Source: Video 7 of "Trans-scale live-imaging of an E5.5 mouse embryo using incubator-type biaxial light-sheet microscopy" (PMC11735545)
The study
The authors build a dual-axis light-sheet microscope with a two-layered incubator, look for imaging conditions that limit phototoxicity, and use it to film living mouse embryos from E5.5 and follow individual cells while the anteroposterior axis is forming.

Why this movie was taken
It is the lateral view of the cell tracking; companion movies show anterior and distal views. The embryo is from the R26-H2B-EGFP line, in which EGFP-tagged histone H2B labels all nuclei (shown in grey). It was cultured in collagen gel and excited at 488 nm. Cells were tracked by hand and assigned to tissues by position and movement. Coloured lines are cell tracks, showing a 300-min subset: green, distal visceral endoderm (DVE); blue (looks cyan), visceral endoderm; yellow, epiblast. Single panel. The printed clock runs from 0:00 to 6:00 h over 61 frames, so about 6 min per frame. Scale bar 50 µm. It relates to Fig 5D, so is probably embryo #1.

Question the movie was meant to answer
How do individual cells of the DVE, visceral endoderm and epiblast move over these 6 h, and how do the three tissues compare?

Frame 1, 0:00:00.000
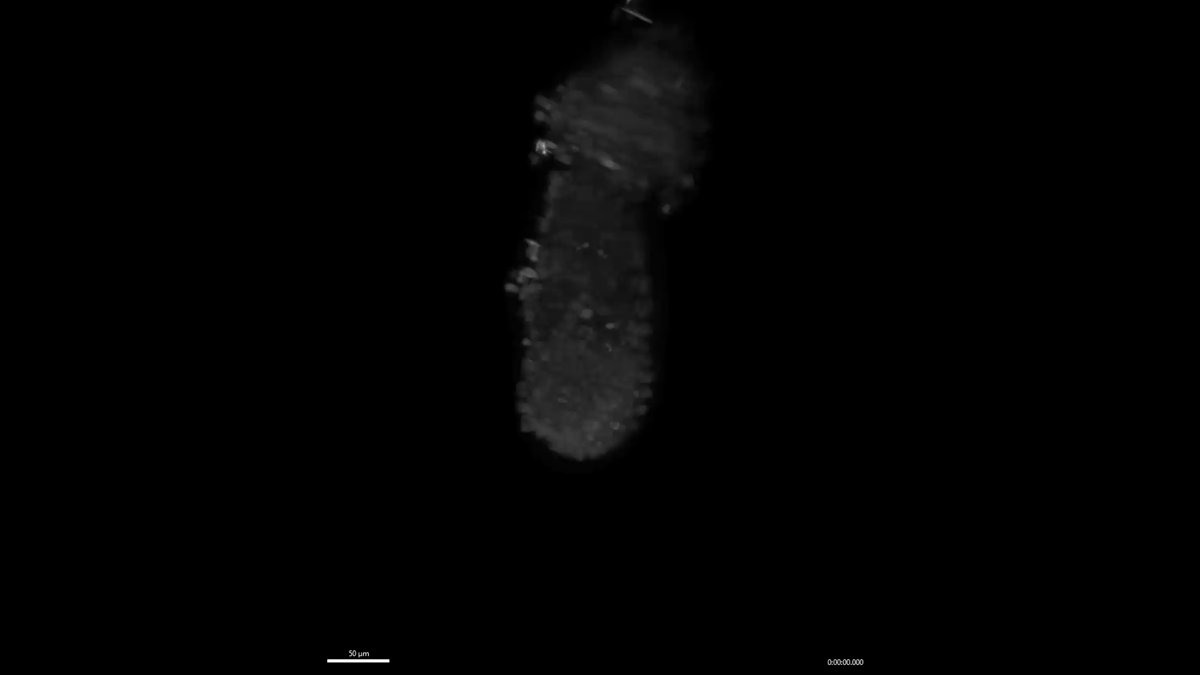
The embryo is an E5.5 egg cylinder, just before its anteroposterior axis becomes visible. H2B-EGFP marks every nucleus: they pack densely in the distal half, where the cup of epiblast lies, and look dimmer and sparser in the proximal half, probably extraembryonic ectoderm. The visceral endoderm wraps both as a single-layered epithelium, its nuclei beading along the flanks. The wider mass at the proximal end is probably the ectoplacental cone.

In embryos of this stage, DVE cells at the distal tip secrete the Nodal and Wnt antagonists Cer1, Lefty1 and Dkk1. They then migrate proximally up one side, exchanging neighbours within the intact epithelium and extending basal protrusions, and stop near the embryonic–extraembryonic boundary. That side becomes anterior, because the epiblast beneath is shielded from posteriorizing signals. Tracking will test whether DVE cells move directionally, and how far the surrounding endoderm and epiblast move with them.

At this moment the cylinder is upright and intact, with a rounded tip and no tracks drawn yet. H2B cannot identify DVE, so one frame reveals neither its position nor the future anterior. A few bright, compact nuclei inside may be mitotic or dying; the bright cluster on one flank is perhaps residual parietal endoderm or damaged cells.

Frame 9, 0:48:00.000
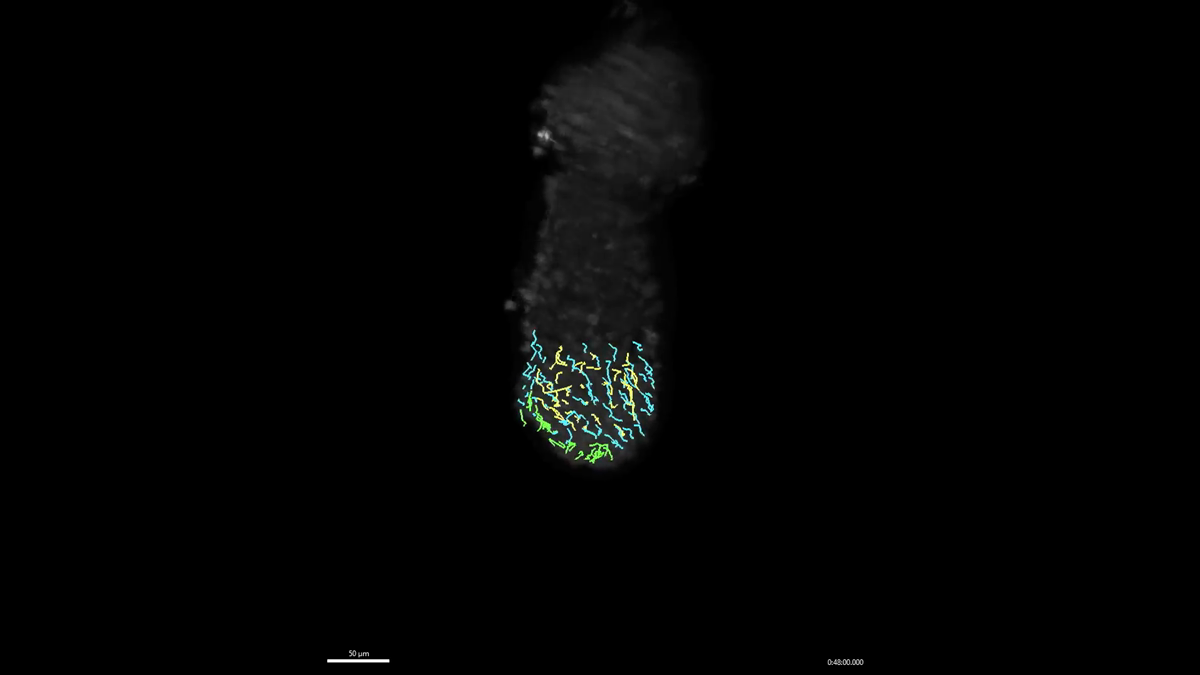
Tracked nuclei now show all three tissues in motion, with the DVE moving against the rest. The DVE was already lopsided when tracking began, occupying the tip and the lower part of one flank. Over 48 min the leading cells of the flank group advance roughly 10 µm proximally, while the tip cells mostly tangle in place. Directed migration is therefore probably starting in the leaders, making this flank the probable anterior.

The ordinary visceral endoderm leaves longer, largely parallel paths that run distally by several micrometres on both flanks. Little of this can be credited to endoderm flowing in behind the DVE, because the tip itself moves about 8 µm distally, untracked extraembryonic tissue about 5 µm, and many epiblast tracks lean the same way. The embryo is probably settling or stretching in its gel, so the DVE leaders climb against a shared shift that hides part of their movement.

Otherwise epiblast paths are short and varied, fitting nuclei that shuttle within a pseudostratified epithelium and divide. One long straight epiblast step, appearing by 0:42, may be a separating daughter or a tracking jump.

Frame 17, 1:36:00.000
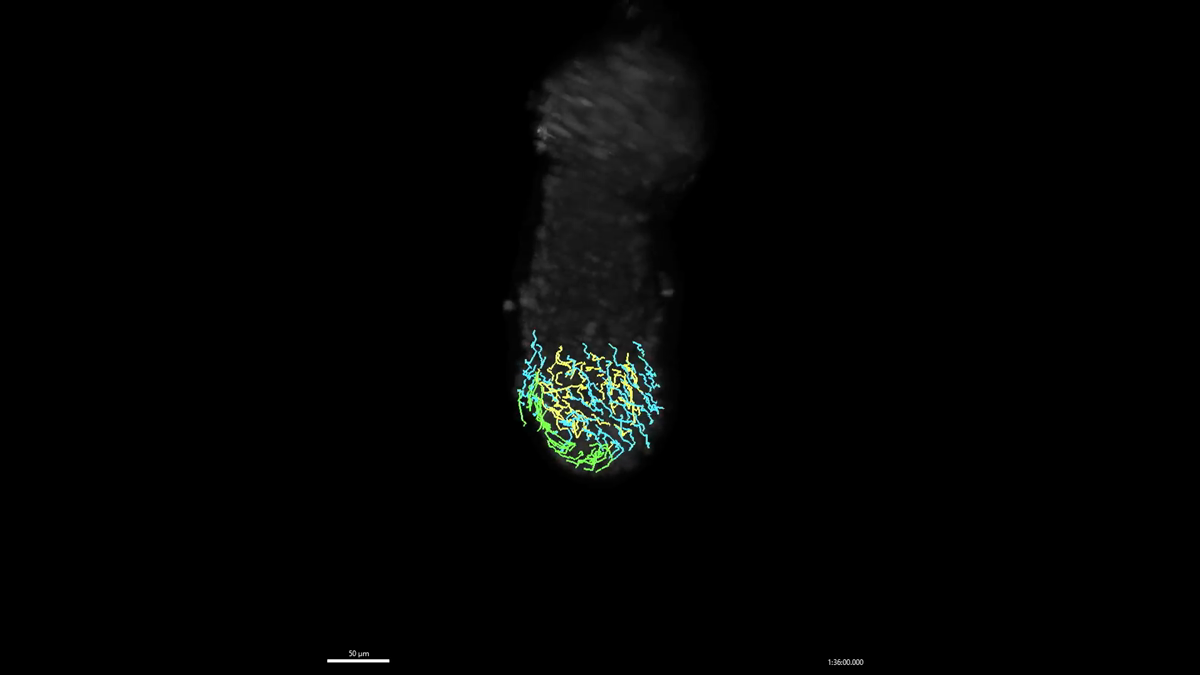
The DVE is now clearly migrating: its leading cells advance up the flank by roughly 15 µm in 48 min, supporting this side as the probable anterior. Trailing cells join in as the earlier tangle at the tip draws out into longer arcs, which close the gap with the flank group and form one curved stream. Those arcs also reach slightly further distally as the tip itself extends by about 5 µm, so growth or drift probably adds to some paths.

The visceral endoderm keeps moving distally on the opposite flank, and a few of its paths bend toward the trailing edge of the DVE. Those few fit endoderm beginning to fill in behind the migrating cells while the layer stays continuous. Most of the movement is no larger than the extension of the tip, however, so elongation of the cylinder could carry much of it.

Epiblast paths become more winding. On the opposite flank they extend little while nearby endoderm continues, which weakens the idea that rotation of the whole cylinder explains the endoderm's movement; beneath the DVE flank several lean distally, against the DVE. The endoderm is probably sliding over the epiblast.

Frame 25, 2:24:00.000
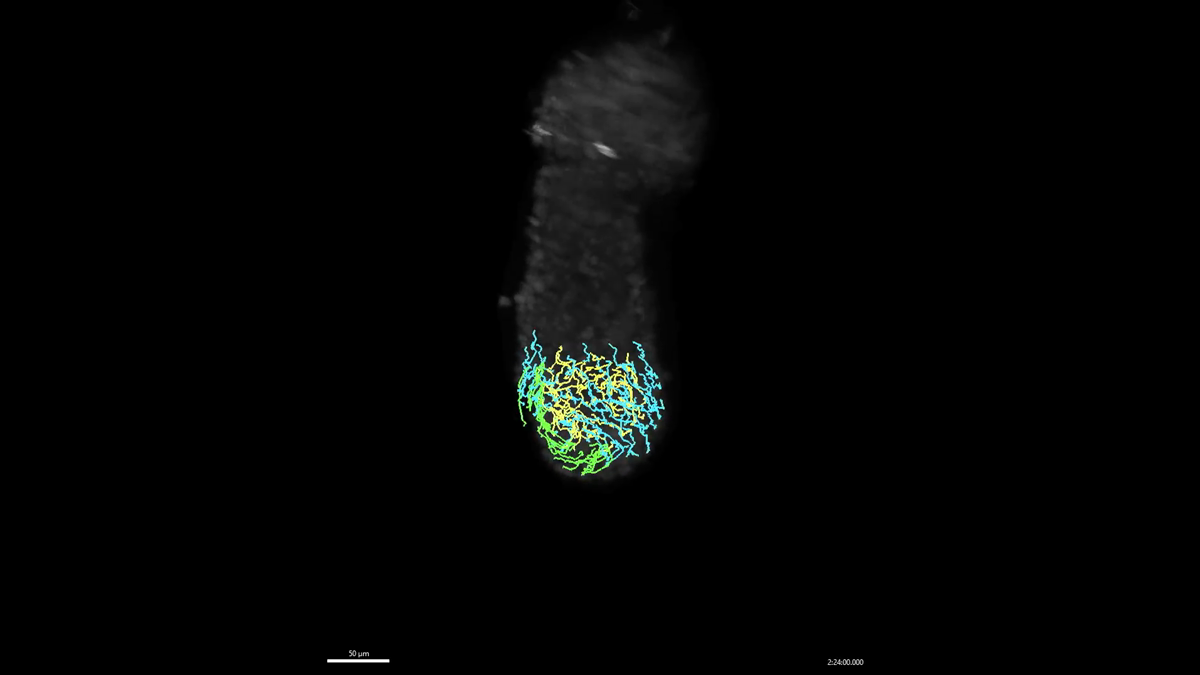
The DVE is still advancing collectively up the probable anterior flank. Seen from the side, the proximal edge of the main stream gains about 8 µm in 48 min and a second group on the same flank catches up by nearly 20 µm, while trailing cells at the tip curve further toward that side. The smaller gain at the edge is probably foreshortening around the curved flank rather than slowing, because in the companion anterior view of the same embryo the leaders keep climbing at least as fast as before.

Behind them, one or two visceral endoderm paths near the tip bend toward the trailing DVE, but most new endoderm steps there lead distally or away from it, so infilling is still slight. Epiblast tracks mostly thicken into local tangles, especially beneath the DVE flank, so its nuclei move without matching the DVE stream.

Near 2:06 a nucleus on the proximal flank brightens, then separates into two along the proximodistal axis by 2:18, about 18 µm apart: probably a dividing extraembryonic visceral endoderm cell. Between 1:42 and 1:54 a bright pair also parts just outside the opposite flank, perhaps another division or a shed cell.

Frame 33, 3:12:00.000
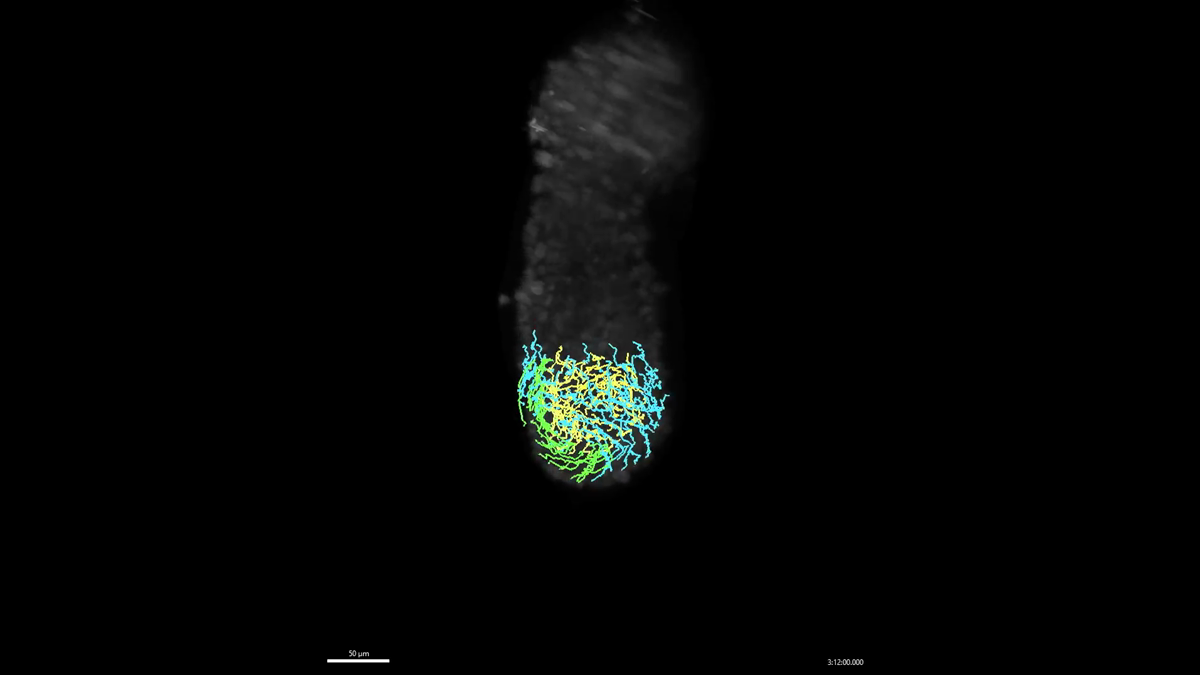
The DVE's leaders have nearly stalled while its rear keeps moving, so the population is compacting along the probable anterior flank. The proximal edge of the main stream gains only about 3 µm in 48 min, nearly all of it by 2:48, and the flank tracks thicken and spread sideways instead. The companion anterior view shows the front stopping at the same time, so foreshortening does not explain the stall. Trailing cells meanwhile sweep out of the tip toward that flank, their arcs growing by 10 µm or more. The front is probably meeting a barrier or its stopping zone: in embryos of this age, DVE-derived cells halt abruptly at the embryonic–extraembryonic boundary and then move laterally [PMC4216468].

Near the tip, visceral endoderm now runs into the space behind the DVE, with one path extending roughly 15 µm beside the trailing cells. Endoderm is therefore probably starting to replace the departing cells in a continuous sheet, though this rests on few paths and the tip also extends about 6 µm. Higher on the flanks, endoderm shows no such flow.

Epiblast tracks mostly become denser in place, so most epiblast nuclei still shuffle locally.

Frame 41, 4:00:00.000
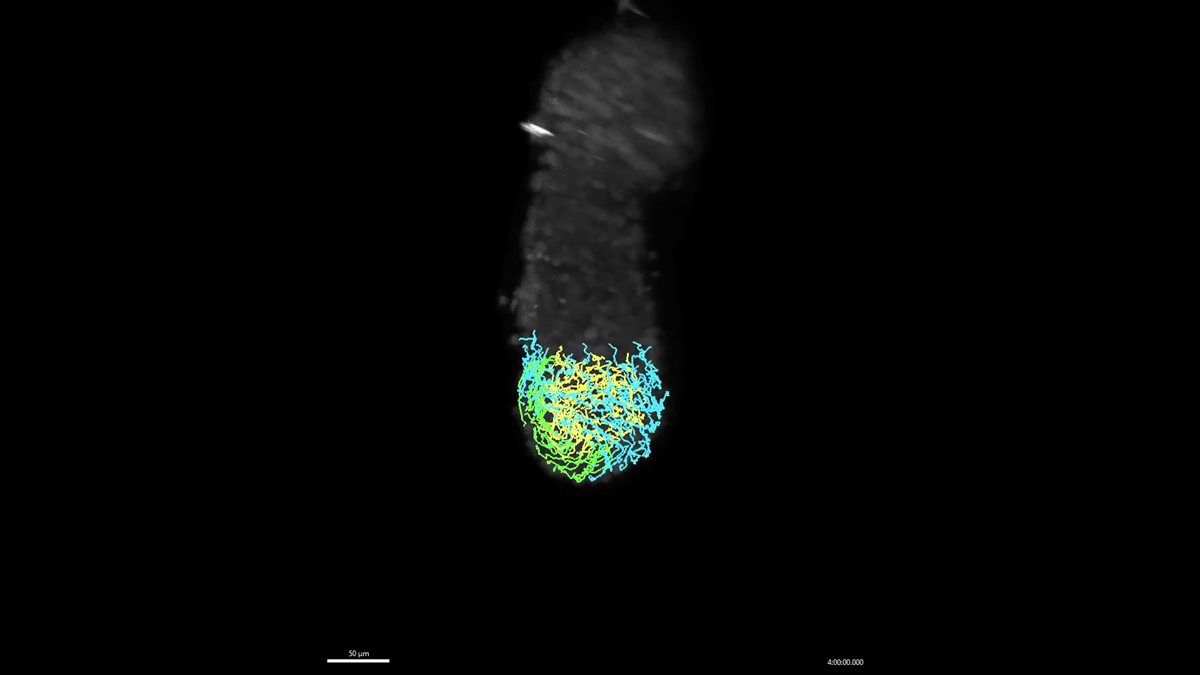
The DVE's forward advance has almost ended: its proximal edge gains only about 2 µm in 48 min, and the foremost tracks now bend sideways across the flank. This fits leaders turning laterally at a stopping zone, though the stretch is short. Trailing cells still climb out of the tip, and their arcs curve up the probable anterior flank to close the remaining gap below the leaders. These arcs lengthen without reaching further distally, so growth of the cylinder explains less of this movement than before.

Ahead of the DVE, one visceral endoderm cell that had been moving proximodistally turns and travels about 10 µm sideways, so endoderm in the DVE's path may be displaced around the circumference. In other embryos, endoderm ahead of the migrating cells likewise moves sideways once it meets the extraembryonic border [PMC3042994]. Endoderm near the tip hooks and tangles more, suggesting a weakening flow. Epiblast nuclei still mainly shuffle locally, but a few near the tip lean toward the probable anterior flank, as the trailing DVE does.

In the untracked proximal half, small bright bodies accumulate along both flanks, perhaps fragments of dying or shed cells; H2B alone cannot confirm death.

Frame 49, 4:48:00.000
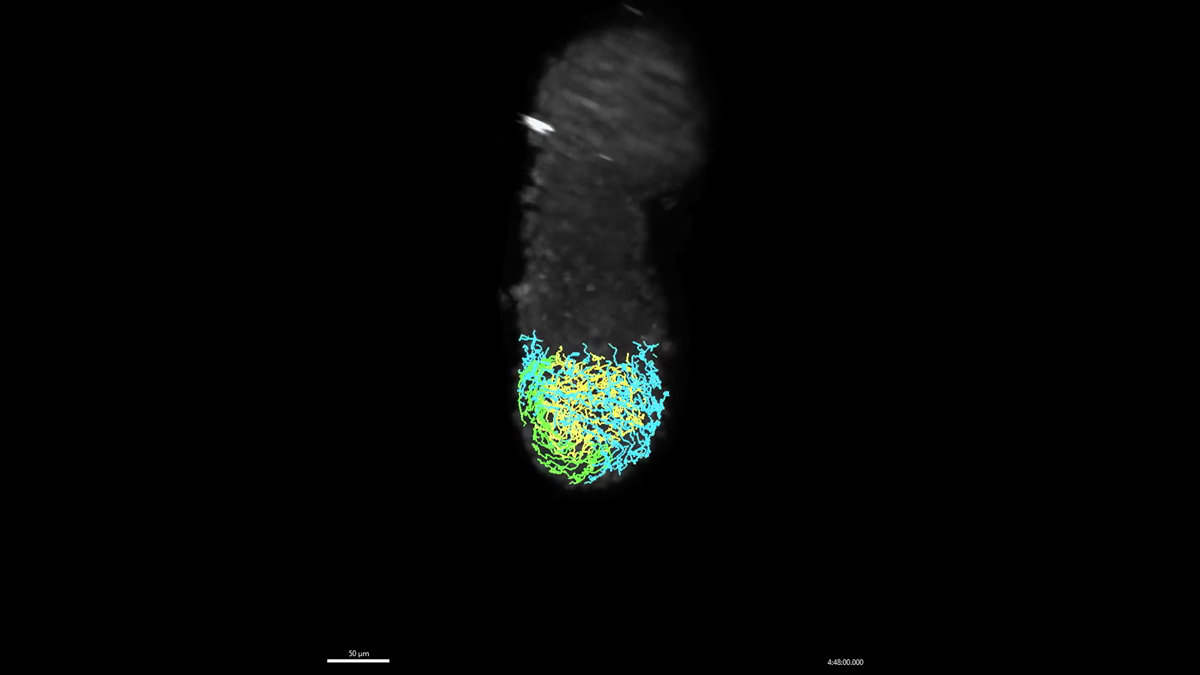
The DVE has settled at its front while its rear is still moving: the leading edge gains nothing measurable in 48 min and its tracks only thicken, which fits leaders held at a stopping zone. At the tip, the hindmost DVE path lengthens by about 8 µm toward the probable anterior flank and an endoderm path follows by about 5 µm, so trailing cells are still clearing the tip and endoderm takes up the space behind them.

At the proximal edge of the tracked region, endoderm paths on both flanks extend sideways by about 5 µm. On the opposite flank the cylinder also bulges outward by several micrometres, so tissue expansion may carry those cells. Most epiblast nuclei keep shuffling locally.

On the probable anterior flank, just below the presumed ectoplacental cone, a nucleus brightens by 4:18 and resolves into two parallel bars by 4:30, probably anaphase. The small bodies on the opposite flank have largely vanished, so they were short-lived or moved out of view.

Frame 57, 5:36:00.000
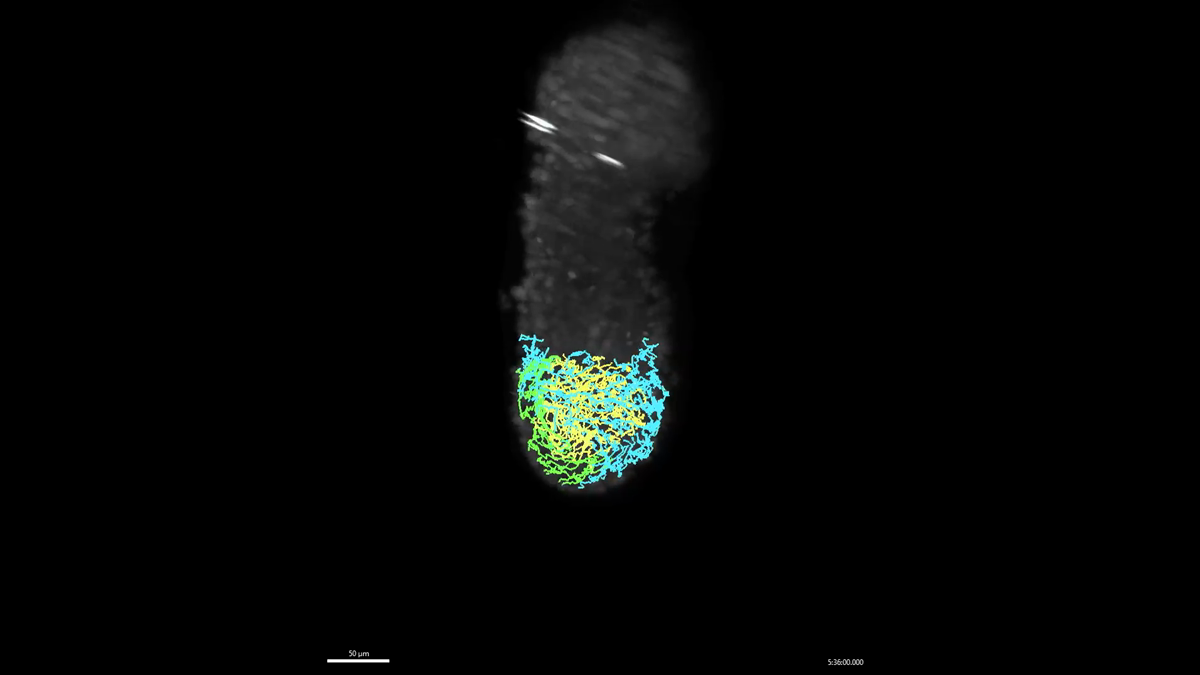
The DVE front remains parked, its proximal edge not measurably advancing in 48 min, which strengthens the case for a stopping zone on the probable anterior flank. The rear still creeps: the hindmost DVE path at the tip lengthens by about 6 µm toward that flank, and endoderm follows by a similar distance. The rear edge of the DVE paths also retreats, but from 5:00 the 300-min track window drops the oldest segments, so that retreat shows where cells started as much as new departure. The same trimming removes proximal spurs of endoderm paths in mid-flank, suggesting those cells began further proximally and moved distally. Ahead of the DVE, one endoderm path now remains as a sideways arc, consistent with circumferential displacement.

The tip extends about 3 µm and the extraembryonic flank opposite the DVE bulges outward, so growth or reshaping continues as migration wanes. Most epiblast nuclei still shuffle locally.

Near the presumed ectoplacental cone, a body that has stayed bright since 3:54 shows two parallel streaks by 5:18, as it did briefly at 4:06. They do not separate further, fitting condensed debris better than division.

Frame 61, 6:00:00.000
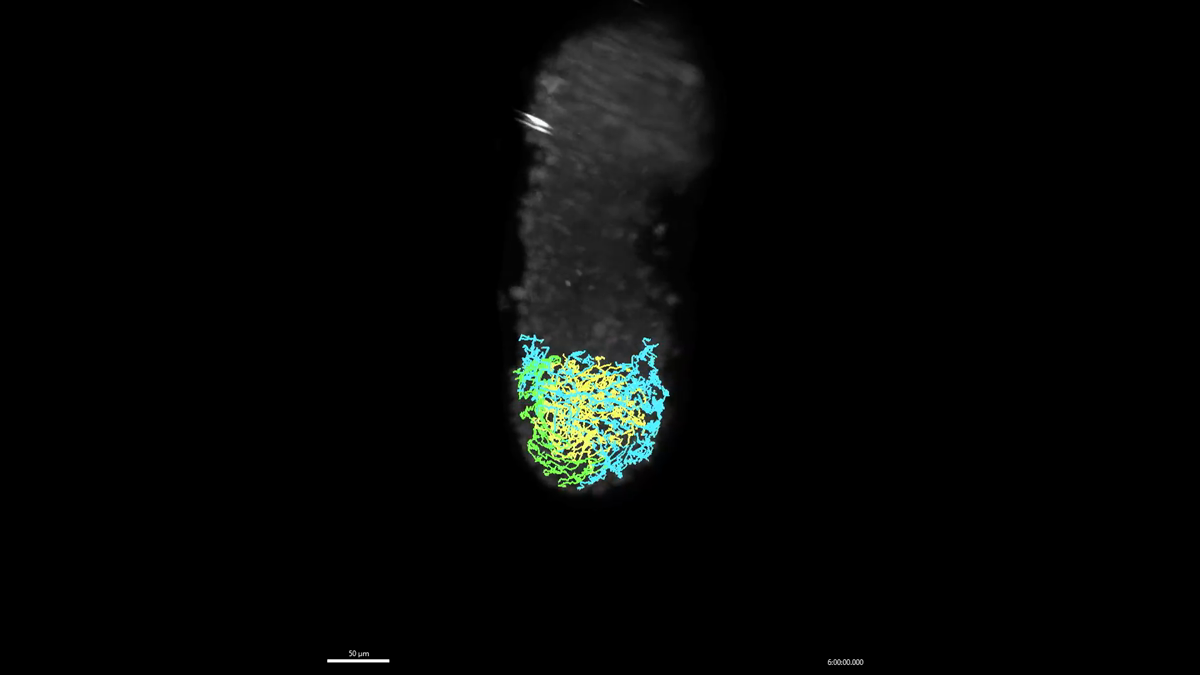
The DVE ends the movie with its front settled on the probable anterior flank and still not advancing proximally. One leading path extends outward by about 4 µm and the hindmost path at the tip gains only about 2 µm, so small adjustments continue as migration fades. The long mid-flank stretch of DVE track that vanishes by 5:54 does not show cells moving now. As the 300-min window trims old segments, a cell crossed that stretch in roughly the first hour, fitting early rapid migration followed by stalling. Endoderm ends around the part of the tip the DVE has vacated. DVE movement was the most directional, a few endoderm cells followed it across the tip, and most epiblast nuclei stayed locally tangled, though a few near the tip drifted the same way as the DVE.

In the extraembryonic region, a bright, irregular nucleus persists through 5:54, then gives way to two compact bodies about 13 µm apart by 6:00. This is probably anaphase or telophase, although fragmentation is possible. Bright bodies also appear along the opposite flank from 5:48, perhaps shed cells. Near the ectoplacental cone, the paired streaks still do not separate.

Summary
In this E5.5 egg cylinder, DVE cells move within the visceral endoderm that encloses the epiblast. In other studies, DVE cells secrete Nodal and Wnt antagonists, so their destination defines the anterior side of the epiblast. In the first 48 min all tissues, including untracked extraembryonic tissue, shifted distally by several micrometres, while the DVE's leaders climbed about 10 µm up one flank, the probable anterior. The front gained roughly 15 µm by 1:36 and about 8 µm more, seen from the side, by 2:24. It then stopped fairly abruptly: about 3 µm by 3:12, 2 µm by 4:00 and nothing after, within about 10 µm of the proximal limit of the epiblast tracks. Trailing cells kept leaving the tip until about 5:36, so the population closed up behind its front. A few visceral endoderm cells followed them across the tip, while most epiblast nuclei shuffled locally. A few cells divided, and the cylinder lengthened and widened. H2B-EGFP shows nuclei only, so protrusions, forces and signals remain unseen.

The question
The movie answers this partly. DVE cells moved most directionally, first proximally and, from about 2:48, slightly sideways at the front. Early visceral endoderm paths mostly ran distally, but much of that was shared with the epiblast and the tip itself (0:00 to 1:36). Later, only a few endoderm cells clearly followed the DVE across the tip (2:24 to 5:36), and some ahead turned around the circumference (3:12 to 4:48). Most epiblast paths became locally tangled, though a few near the tip leaned toward the probable anterior flank from about 3:12. The companion anterior view shows the same stop at the front, so foreshortening does not explain it. Limits remain: shared drift and elongation add to every path, the track window removes old segments from 5:00, and the companion views show that epiblast was tracked mainly on the side facing the viewer. Because tissues were assigned partly by movement, the directional contrast is also partly circular. No marker confirms DVE identity or the anterior side.

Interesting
1. The DVE front stops while its rear advances. This could mean a stopping cue or a mechanical barrier near the embryonic–extraembryonic boundary; in other embryos endoderm beyond that boundary exchanges neighbours less and carries an apical actin shroud [PMC3042994]. I am fairly sure of the stall, unsure of the cause. Three-dimensional tracking with a DVE reporter (Hex or Cer1) and laser ablation of endoderm ahead would help separate them.

2. Endoderm ahead of the DVE turns sideways while a few endoderm cells enter the tip behind it. This could be a recirculating flow that keeps the epithelium continuous, but both parts rest on few tracks, and part of the vacated tip has no tracked cells in the distal companion view. Membrane labelling would show neighbour exchange, and blocking DVE migration (for example, Rac1 loss) would show whether any flow depends on it.

3. The cylinder's tip lies nearly 30 µm further distally at 6:00 than at 0:00, and its distal half is wider. Roughly the first 8 µm came with a distal shift of the extraembryonic region, so settling in the gel is likely there. Afterwards that region's flank landmarks stayed put or moved slightly back while the tip kept extending, which favours elongation or growth. Gel beads, nuclear counts and volume measurements would separate these.

